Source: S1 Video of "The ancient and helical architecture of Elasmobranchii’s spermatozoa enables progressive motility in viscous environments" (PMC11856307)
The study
The authors film live sperm of three elasmobranchs, the freshwater ray Potamotrygon motoro, the skate Raja asterias and the shark Scyliorhinus canicula, in artificial seminal fluid. Methylcellulose (MC) sets the viscosity: 0% is low, 0.75% or more is high (about 80 mPa·s at 0.75%, 200 at 1%, 4000 at 2%).

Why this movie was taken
It concerns spermatozeugmata, clusters of sperm with no capsule around them. Raw sperm was placed unmixed in a flat drop of medium. Phase contrast, x20 or x100 objective, no stain or fluorescent marker; cameras ran at 193 or 2000 frames per second. Black title card first, then clips lettered a to e, which the text gives as ray (a), shark (b, c) and skate (d, e). The last clip is labelled skate, 0.75% MC. Each sperm has a long helical head (about 48 µm in skate, 54 in ray, 59 in shark), a midpiece and a flagellum. Playback speed not stated; no scale bar or clock seen in the frames checked.

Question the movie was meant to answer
How do the clusters, and the heads and flagella of the sperm in them, behave in these media, and does this differ between species?

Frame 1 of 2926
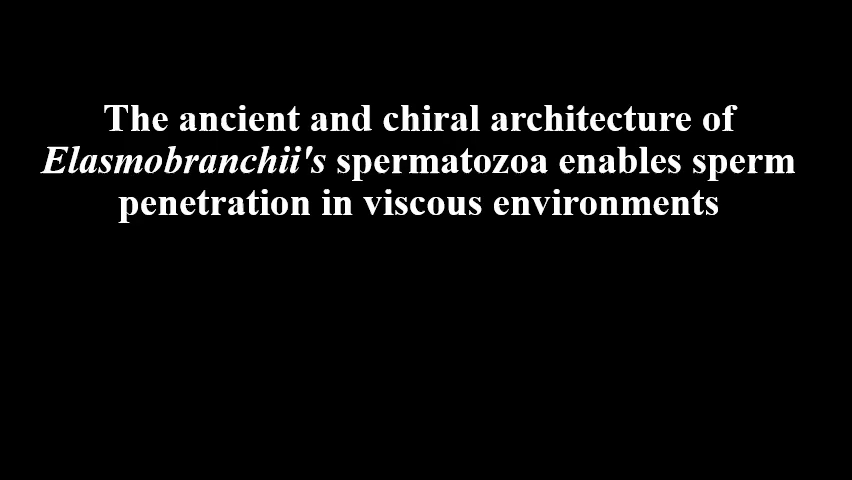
Elasmobranch sperm are built for internal fertilisation, where they must travel through the viscous fluids of the female tract. Each cell has a long, corkscrew-shaped head holding the condensed nucleus, a midpiece whose mitochondria can supply ATP, and a flagellum driven by dynein motors sliding axonemal microtubules. At this scale viscosity outweighs inertia, so a cell moves only while its flagellum pushes. A helical head adds a second possibility: if flagellar torque spins the cell, the head could screw forward, provided the medium resists sideways slip. In many elasmobranchs sperm leave the male grouped; here the groups are spermatozeugmata, clusters with no capsule, so the cells probably hold together by head-to-head contact or a sticky matrix, and their beating flagella may move the whole cluster.

The experiment asks how clustered sperm of ray, shark and skate behave when methylcellulose thickens the seminal fluid: whether heads rotate, flagella coordinate, and clusters travel or shed cells, and whether species differ.

No sperm is visible yet, so the cells' state is unknown. The frame is a title card saying that chiral architecture enables penetration of viscous environments; that is the authors' conclusion, which the clips must still support.

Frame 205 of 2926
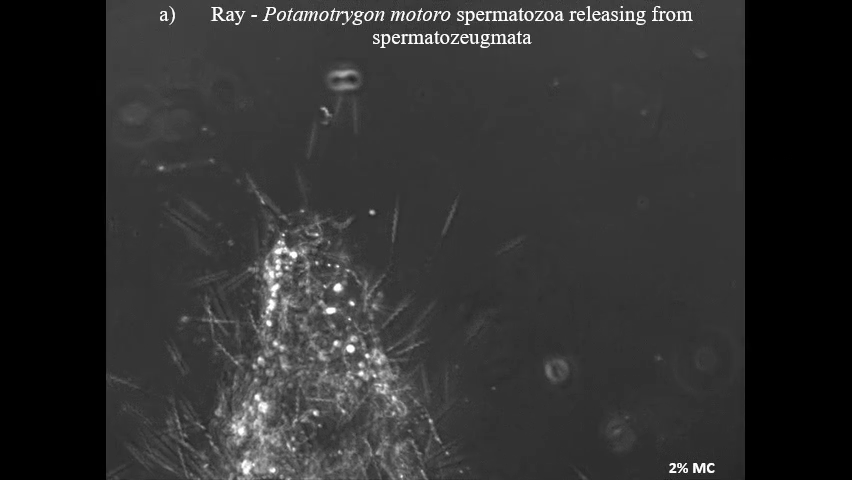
The ray spermatozeugma appears to be shedding sperm at its surface, in 2% methylcellulose (about 4000 mPa·s, thousands of times thicker than water). Around a dense core, many long heads with the serrated outline of a helix seen side-on stick out at steep angles, and others lie separate in the medium. Several point away from the cluster, and one seems to trail a faint thread back toward it, probably its flagellum. That suggests cells leave head first, and it weakens my idea of head-to-head contact: at this edge, entangled flagella or a matrix seem likelier tethers.

With no capsule to break, each sperm would need only to overcome local adhesion, perhaps by screwing outward. But this is the clip's first view, so neither rotation nor escape has been seen, and the free cells could have been shaken loose when the drop was made. The bright round bodies in the core could be secretion droplets or residual cytoplasm; without a stain they cannot be identified.

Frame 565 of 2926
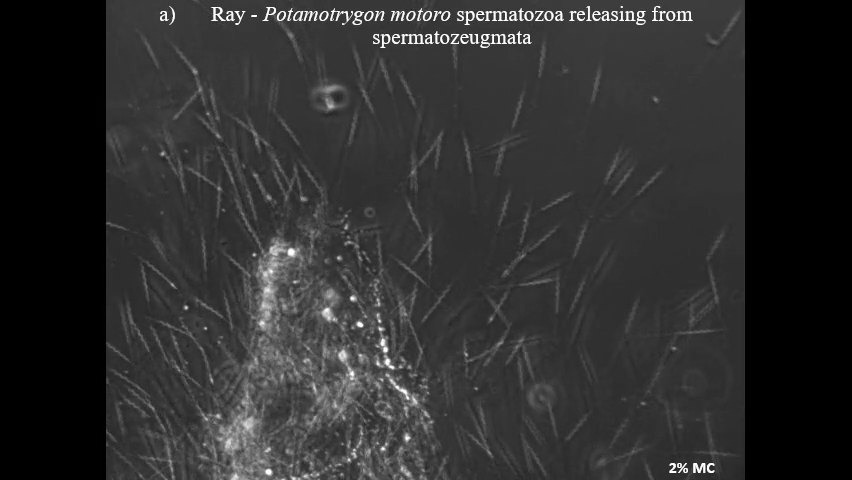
The ray sperm are actively leaving the cluster and fanning out through medium thousands of times thicker than water. Two heads just beyond the cluster tip advanced steadily along their own long axes, the faster covering about four head lengths before nearing the edge of the view, and many more cells followed to fill the medium on all sides. Suspended round bodies drifted by less than one head length, and not outward, so flow cannot explain this. My earlier worry that free cells were merely shaken loose now looks unlikely as the main cause.

The straight heads move lengthwise with little sideways slip, as expected if flagellar torque screws the helix through a resistant polymer, but rotation itself is not resolved here. The core stays in place, so release, rather than collective travel, dominates in this clip; its outward-pointing cells probably pull against one another. Part of the final rise in sharp heads reflects a focus change, so it is not a sudden burst of release.

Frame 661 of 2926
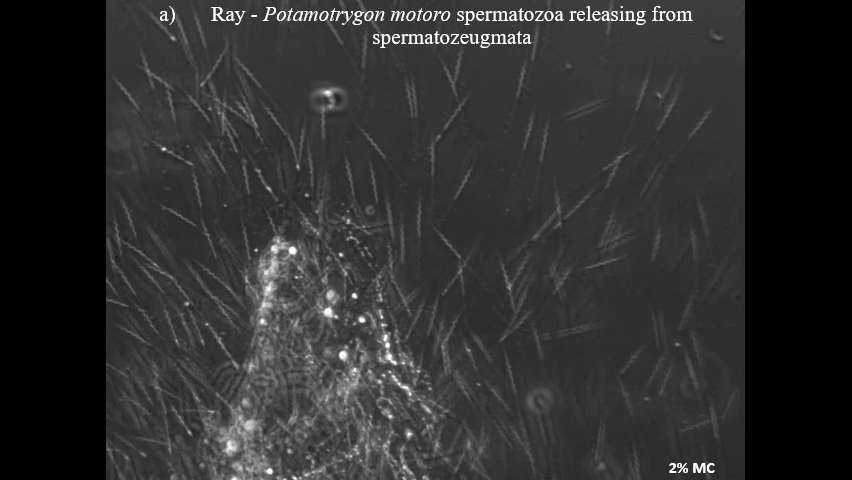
The ray sperm keep spreading from the cluster, but no longer on purely radial tracks. Many heads above the tip and along the left flank still lie roughly outward, while to the right heads cross at many angles. One appears to slide lengthwise past the flank, up toward the tip, and a nearby outward-pointing head gains less than half its own length. Once free, each cell probably follows its own heading, and speed varies between cells; the movie does not show whether that reflects flagellar thrust, drag or remaining tethers.

The heads stay straight while they advance, which suits steady thrust along the axis, but they need not be rigid: single ray sperm filmed by the same authors at this viscosity buckle their heads to turn, which could also scatter the headings here. The serrated helix is clear, but rotation still cannot be read. The core and its droplets barely shift, so dispersal has not yet visibly eroded it. Fine, evenly spaced arcs now stand out inside the core, possibly the aligned waves of packed flagella, though focus and optical interference could also produce them.

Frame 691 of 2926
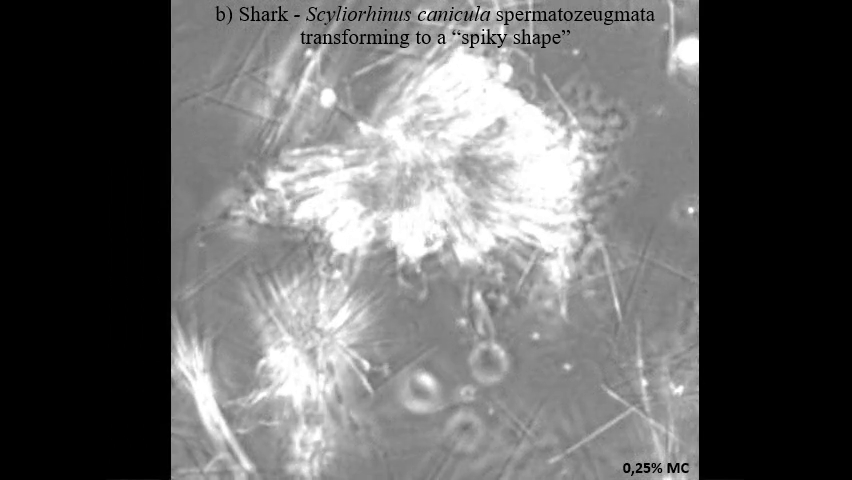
A new clip begins here: shark sperm in 0.25% methylcellulose, a low-viscosity medium, so species and viscosity have both changed from the ray clip and differences cannot be assigned to either alone. The shark sperm are packed in radial order, with dense bundles of elongated cells converging on the middle of the large cluster. Dark, wavy threads fringe one flank beyond the bright bundles. If these are flagella, many cells there have heads inward and tails outward, the reverse of the ray's outward-pointing heads, and thrust would press the heads together and help hold the cluster without a capsule.

A smaller neighbouring cluster already bristles with straight, thin projections, probably heads, so clusters may be at different stages. The caption's "spiky" transformation has not yet been seen. One possible route is that inward-driven heads slide past each other and emerge on the far side. Straight free heads nearby show that some cells are already separate, but not how they got there.

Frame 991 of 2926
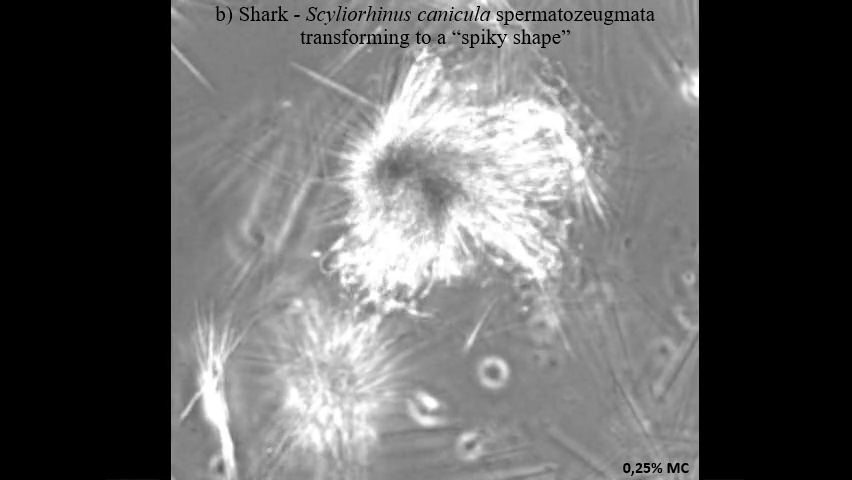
The large shark cluster is pulling itself into a tighter aster and starting to turn spiky. Its bundles converge ever more sharply as several dim foci regroup: one fades while two others darken close together, joined by a dark bridge, to mark an off-centre core. The arm on the side nearest that core is gradually drawn in and folds away, and only late do short, straight spikes emerge along that flank. Nearby droplets move only a small fraction of the cluster's width, so forces within the cluster, not flow, must be reshaping it.

Curled threads still fringe the opposite and lower edges, which supports tails outside and heads pushing in. Their combined thrust probably compacts the core, and heads that slide past it could emerge where few cells oppose them. That fits my proposed route, but no single head can be followed through. The smaller cluster has lost much of its lopsided mass and now bristles more evenly, as if further along the same path, although its softer focus blurs this. Darkening of the core may also partly reflect focus.

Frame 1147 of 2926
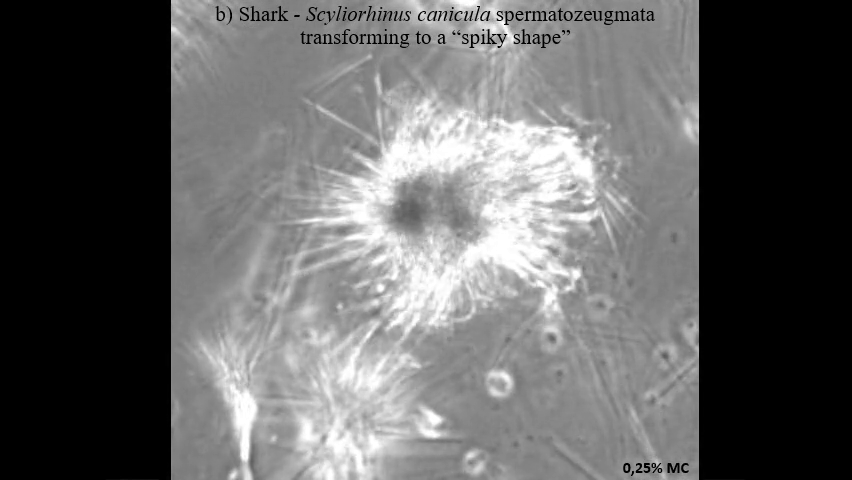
The shark cluster is now clearly becoming spiky, with one side leading. Along the flank nearest the core, the short stubs lengthen steadily into straight, separate projections, and the spiky margin spreads to neighbouring edges. This gradual, lengthwise growth fits straight heads being pushed outward by flagella still inside, although retreating surrounding cells could also expose them. Curled threads persist on the opposite and lower edges, so tail-out cells there probably still push inward, supporting the sliding-through route without tracing any one head.

The tall bundle at the top shortens and splays into the mass, and the notch in the lower edge becomes shallower, making the cluster rounder. It also shifts toward its smaller neighbour, farther than a nearby droplet drifts, and not toward the growing spikes; many cells' thrusts probably largely cancel. The two dark foci turn slightly but stay about equally far apart, one darkening as the other fades, so the core has not yet become a single focus.

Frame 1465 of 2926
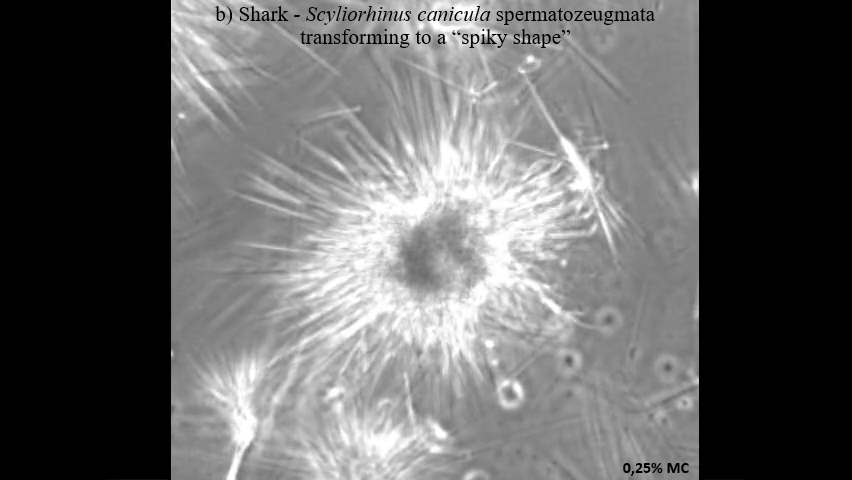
The shark cluster has turned almost wholly spiky, apparently reversing from tails-out to heads-out. Straight projections, already long on the leading flank, spread around the lower edge and then over the top, lengthening steadily rather than in a burst. Curled threads shrink as spikes replace them, persisting longest on the right flank. This sequence supports inward-driven heads sliding through and emerging opposite, though tails simply being drawn inward would look similar, and no single cell can be traced.

The two foci now form one broad, mottled core, probably where flagella and midpieces gather. The spikes converge on it and few seem to detach, so tails or a matrix probably still hold the cells while their outward thrusts balance into a rounder star. The cluster shifts toward its small neighbour, but that neighbour moves the same way, so drift or mutual pushing may contribute and self-propulsion is not shown. Beside it, a small bundle splays straight spikes at one end and flexes a looped thread at the other, probably grouped heads with joined tails.

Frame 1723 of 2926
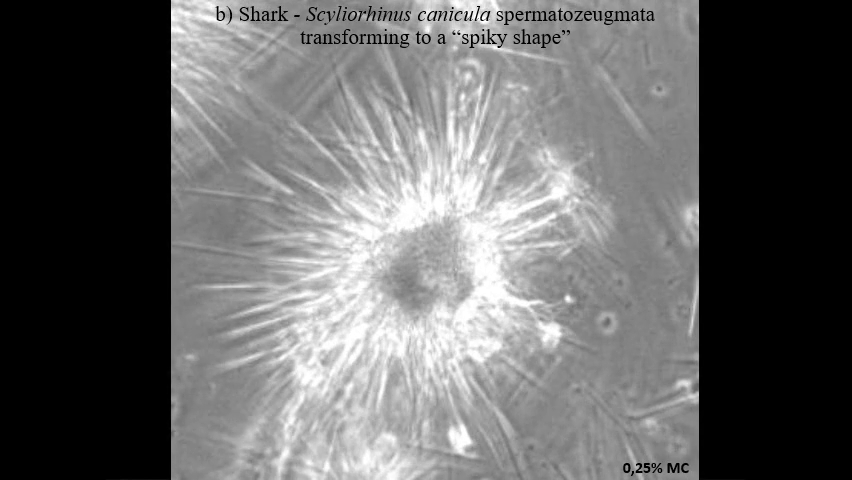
The shark cluster is completing its heads-out star: straight spikes now reach further into the medium around most of the margin, while curled threads remain only in patches on the right flank. Outward flagellar thrust probably still drives this lengthening. A few straight heads lie radially beyond the left spikes, so some cells may be slipping free, though none can be followed out of the mass.

A small bundle beside the lower left flank moves steadily toward the star, its splayed end leading and a thick stalk trailing, while a free droplet stays put. This suggests joined sperm swimming together, with heads in front and bundled flagella pushing, although pulling by attached cells is possible. Its fan narrows to a compact knob, by bunching or tilting, before it reaches the spiky margin and blurs there; overlap at another depth would look like joining. The bundle on the right also becomes indistinct late, but a focus change prevents calling that a fusion.

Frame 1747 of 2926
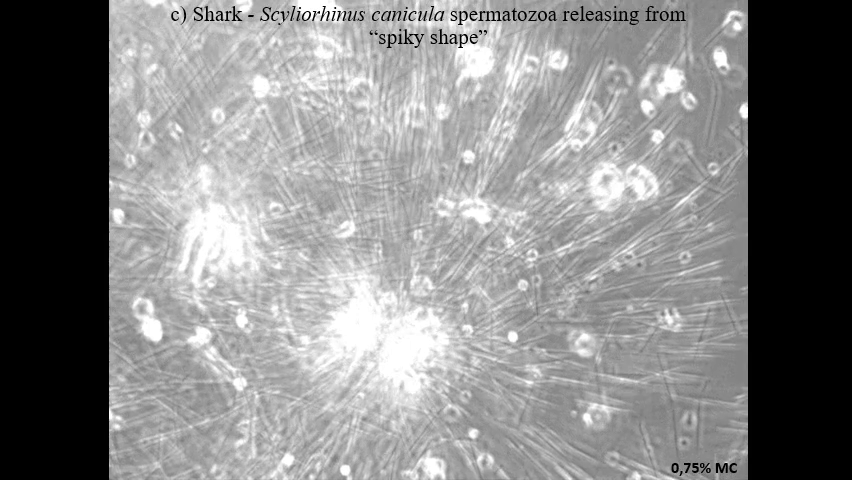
In this new clip the shark clusters appear to be well into release, in 0.75% methylcellulose (about 80 mPa·s). Different clusters in a thicker medium are shown, so this is not the previous star continued, and viscosity alone cannot be credited with the release.

Two adjoining cores sit inside a broad halo of straight sperm that extends several core widths and thins toward the right. Many cells far from the cores still lie radially, as expected if they left from a common centre. Cells this long barely reorient by thermal motion, so a steadily driven, rigid head should hold its course until it meets an obstacle. On the left, where another bundle still holds thick, aligned strands, cells cross at many angles, probably because halos from neighbouring clusters overlap.

If these cells are free, the hold I inferred within the star is temporary. This first view shows alignment but not yet outward movement, and flagella cannot be reliably separated from heads.

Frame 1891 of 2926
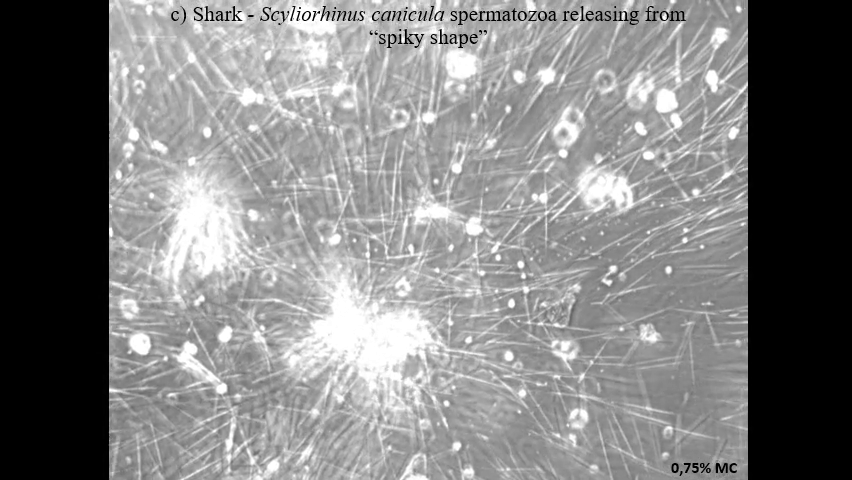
The shark sperm now appear to be streaming outward from the clusters through the 0.75% methylcellulose, which supports release as well as alignment. The sheaf above and to the right of the paired cores extends into medium that was nearly empty, while the stretch between cores and sheaf thins and large droplets stay almost in place. Flow would have carried those droplets too, so flagellar thrust is the better explanation. The sharper focus midway exaggerates how many separate cells appear, but the inner gap keeps opening after it.

The cells remain straight and travel in roughly parallel files, probably because long, stiff bodies crowd into alignment and resist sideways slip. Closer in, more cells cross at steep angles, perhaps arriving from the neighbouring bundle, so radial order fades as streams mix.

Both cores persist with short spikes, and the left bundle still fans out, so a tethered remainder probably stays behind. Head rotation and the moment of detachment remain unresolved.

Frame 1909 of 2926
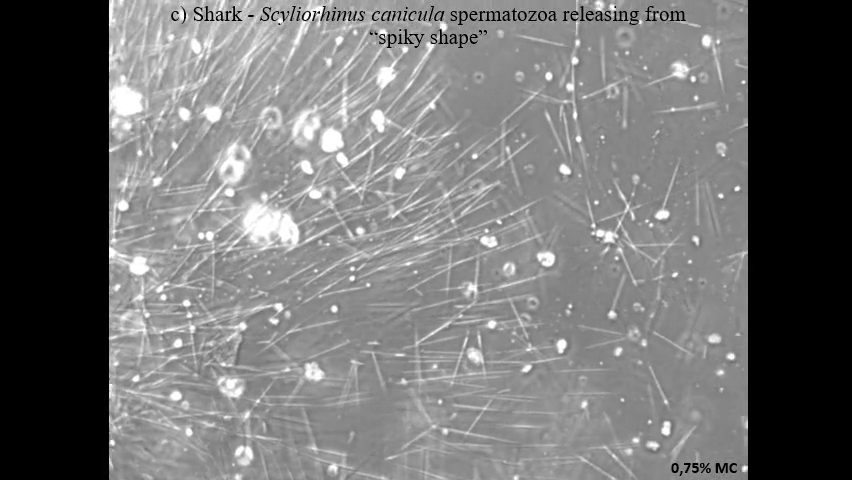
The shark sperm form an advancing front around their cluster, and the field has been moved outward to show it: cores and droplets shift together, so this displacement is not swimming. At the front, straight cells still point away from the cores in nearly parallel files, fanning from steep above to almost level below. They end at a fairly clear margin, beyond which the medium holds only scattered cells at many angles.

Such a margin suggests that many cells left within a limited period and advanced at similar speeds, each stiff head holding its course through the polymer. The alternative, a barrier or denser medium stopping them, looks less likely because the margin is ragged and cells do not pile up there. Radial order therefore survives at the front, although it fades near the cores where streams cross. The scattered cells probably came from elsewhere or left earlier; several cross at a small knot, perhaps caught on debris. So brief an interval shows no clear advance relative to droplets.

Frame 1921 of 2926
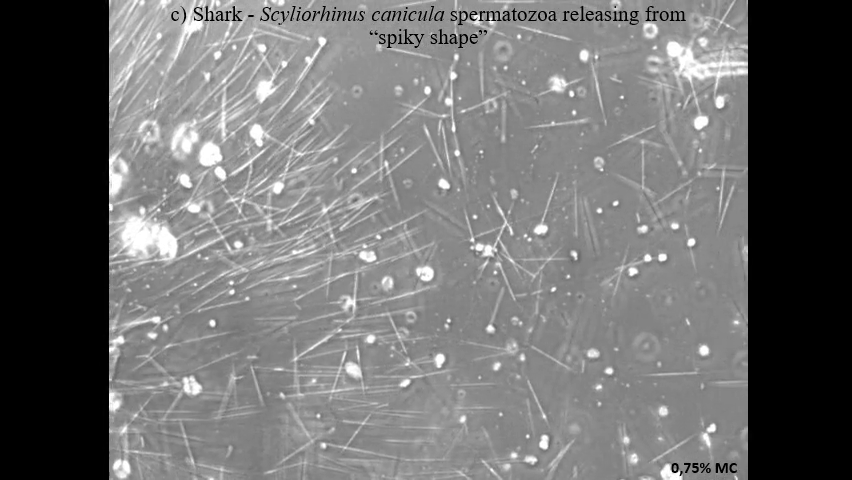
The shark sperm keep their radial order only inside the advancing sheaf. Beyond it, the outward pan now reveals more medium where sparse, equally straight cells lie at almost every angle. Flow or stretched polymer would tend to align these scattered cells too, so their disorder supports a shared origin and crowding between stiff neighbours as the source of the parallel files. The scattered cells probably came from other clusters, left earlier or were separated when the drop was made; the movie shows none of these origins.

Relative to nearby droplets, neither the files' tips nor the scattered cells visibly advance, and the cells at the knot keep the same crossing pattern. That does not show they are immotile, because the interval may be too brief for a measurable step at this viscosity.

At the far edge, thick parallel strands join a bright mass, possibly a remnant bundle of laterally attached sperm, although its makeup cannot be identified without a marker.

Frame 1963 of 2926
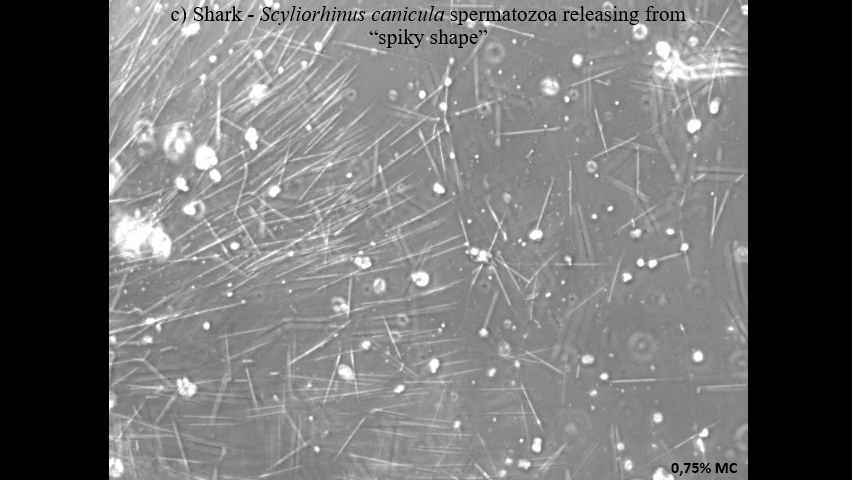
The shark sperm at the front are still advancing, and this slightly longer interval shows it directly. Measured against nearby droplets, the tips of the lower files move outward into nearly empty medium by roughly half a cell's visible straight length or more, while staying close to parallel. Steady flagellar thrust would explain this, with the viscous polymer limiting sideways slip.

Several scattered cells are swimming too, correcting my earlier impression that they were not advancing. One near the top slides along its own axis back toward the cluster, a steep one heads downward, and level ones lower down move inward. Such opposed headings among neighbouring droplets rule out bulk flow. The inward swimmers may come from other clusters, although cells that turned cannot be excluded.

Motility is uneven: the cells at the knot keep their crossing arrangement, as if snagged or inactive. The bright core also remains, so release looks incomplete. Beating and head rotation are still unresolved.

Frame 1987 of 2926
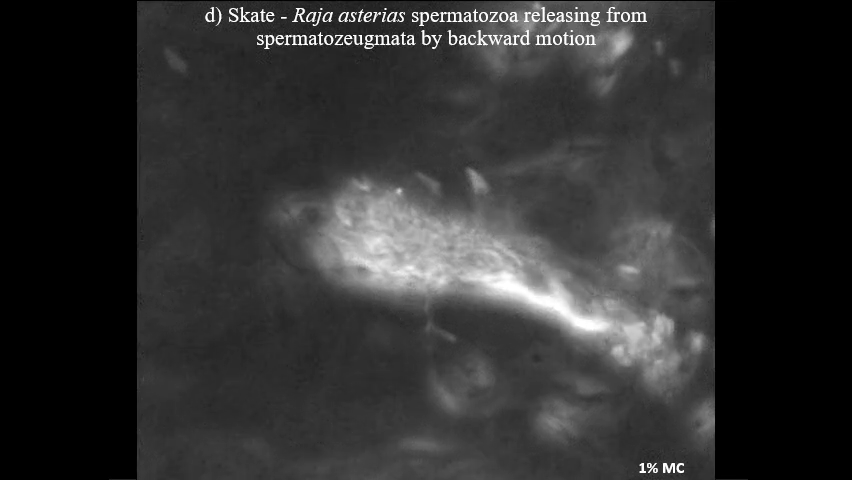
The skate sperm are still held in a compact, one-sided spermatozeugma, now in 1% methylcellulose (about 200 mPa·s). Species and viscosity change again, so neither alone explains the contrast with the shark's radial star. The cluster is club-shaped: a broad end with fine, wavy texture narrows into a bright, smooth stalk where cells align tightly. In single skate sperm filmed by the same authors, the head is a thick corkscrew, the midpiece a straight rod and the flagellum a much thinner, fainter thread. The wavy end is therefore probably packed heads, and the stalk aligned flagella and perhaps midpieces. If so, the cells share one polarity, and their thrusts would add rather than cancel.

The caption says release occurs by backward motion, but this first view shows no movement. If head tips press into material that blocks them, pushing forward would not free them, whereas reversed thrust could back them out. Fruit fly sperm do swim tail first in the female tract (PMC3098850); whether skate sperm reverse must still be seen. A thin, branched thread projecting from the lower flank may be a partly freed cell or a matrix strand.

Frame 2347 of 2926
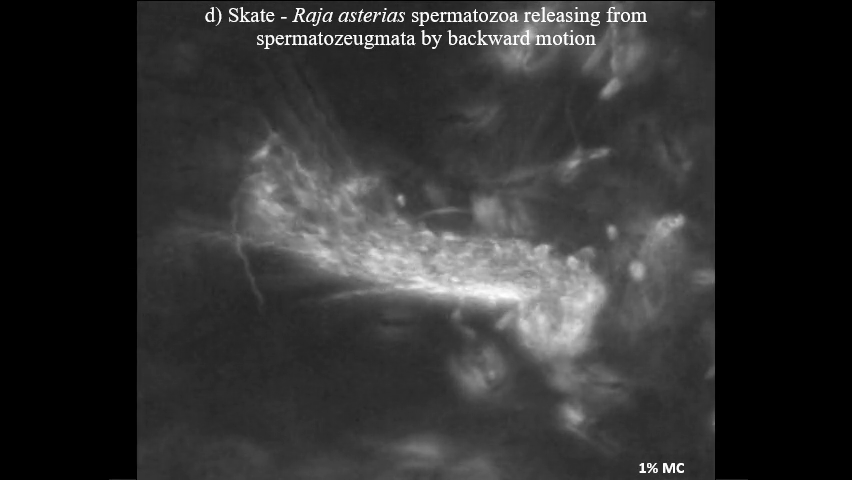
The skate cluster sheds its first sperm, and those that can be followed leave head first. Along the lower flank a pair of wavy threads slides outward side by side, while blurred ones stream up from the broad end. Below the stalk one cell comes out in full: a thick corkscrew, then a straight bright rod, then a long faint thread still reaching back to the cluster. A second, on the upper flank, repeats that order. It matches head, midpiece and flagellum in free skate sperm, so the flagella push from behind. Nearby round bodies stay almost fixed, so this is swimming, not flow. The caption's backward motion is not seen in these cells; any backing out would have to happen inside the packed mass.

Release then pauses while the cluster reshapes. The smooth stalk buckles into a tight loop and straightens, which suits a bundle of flexible flagella; later that end swells into a granular lobe and the broad end frays. The early focus change does not explain these movements. One wavy thread stays hooked at the broad end, so some cells probably remain tethered.

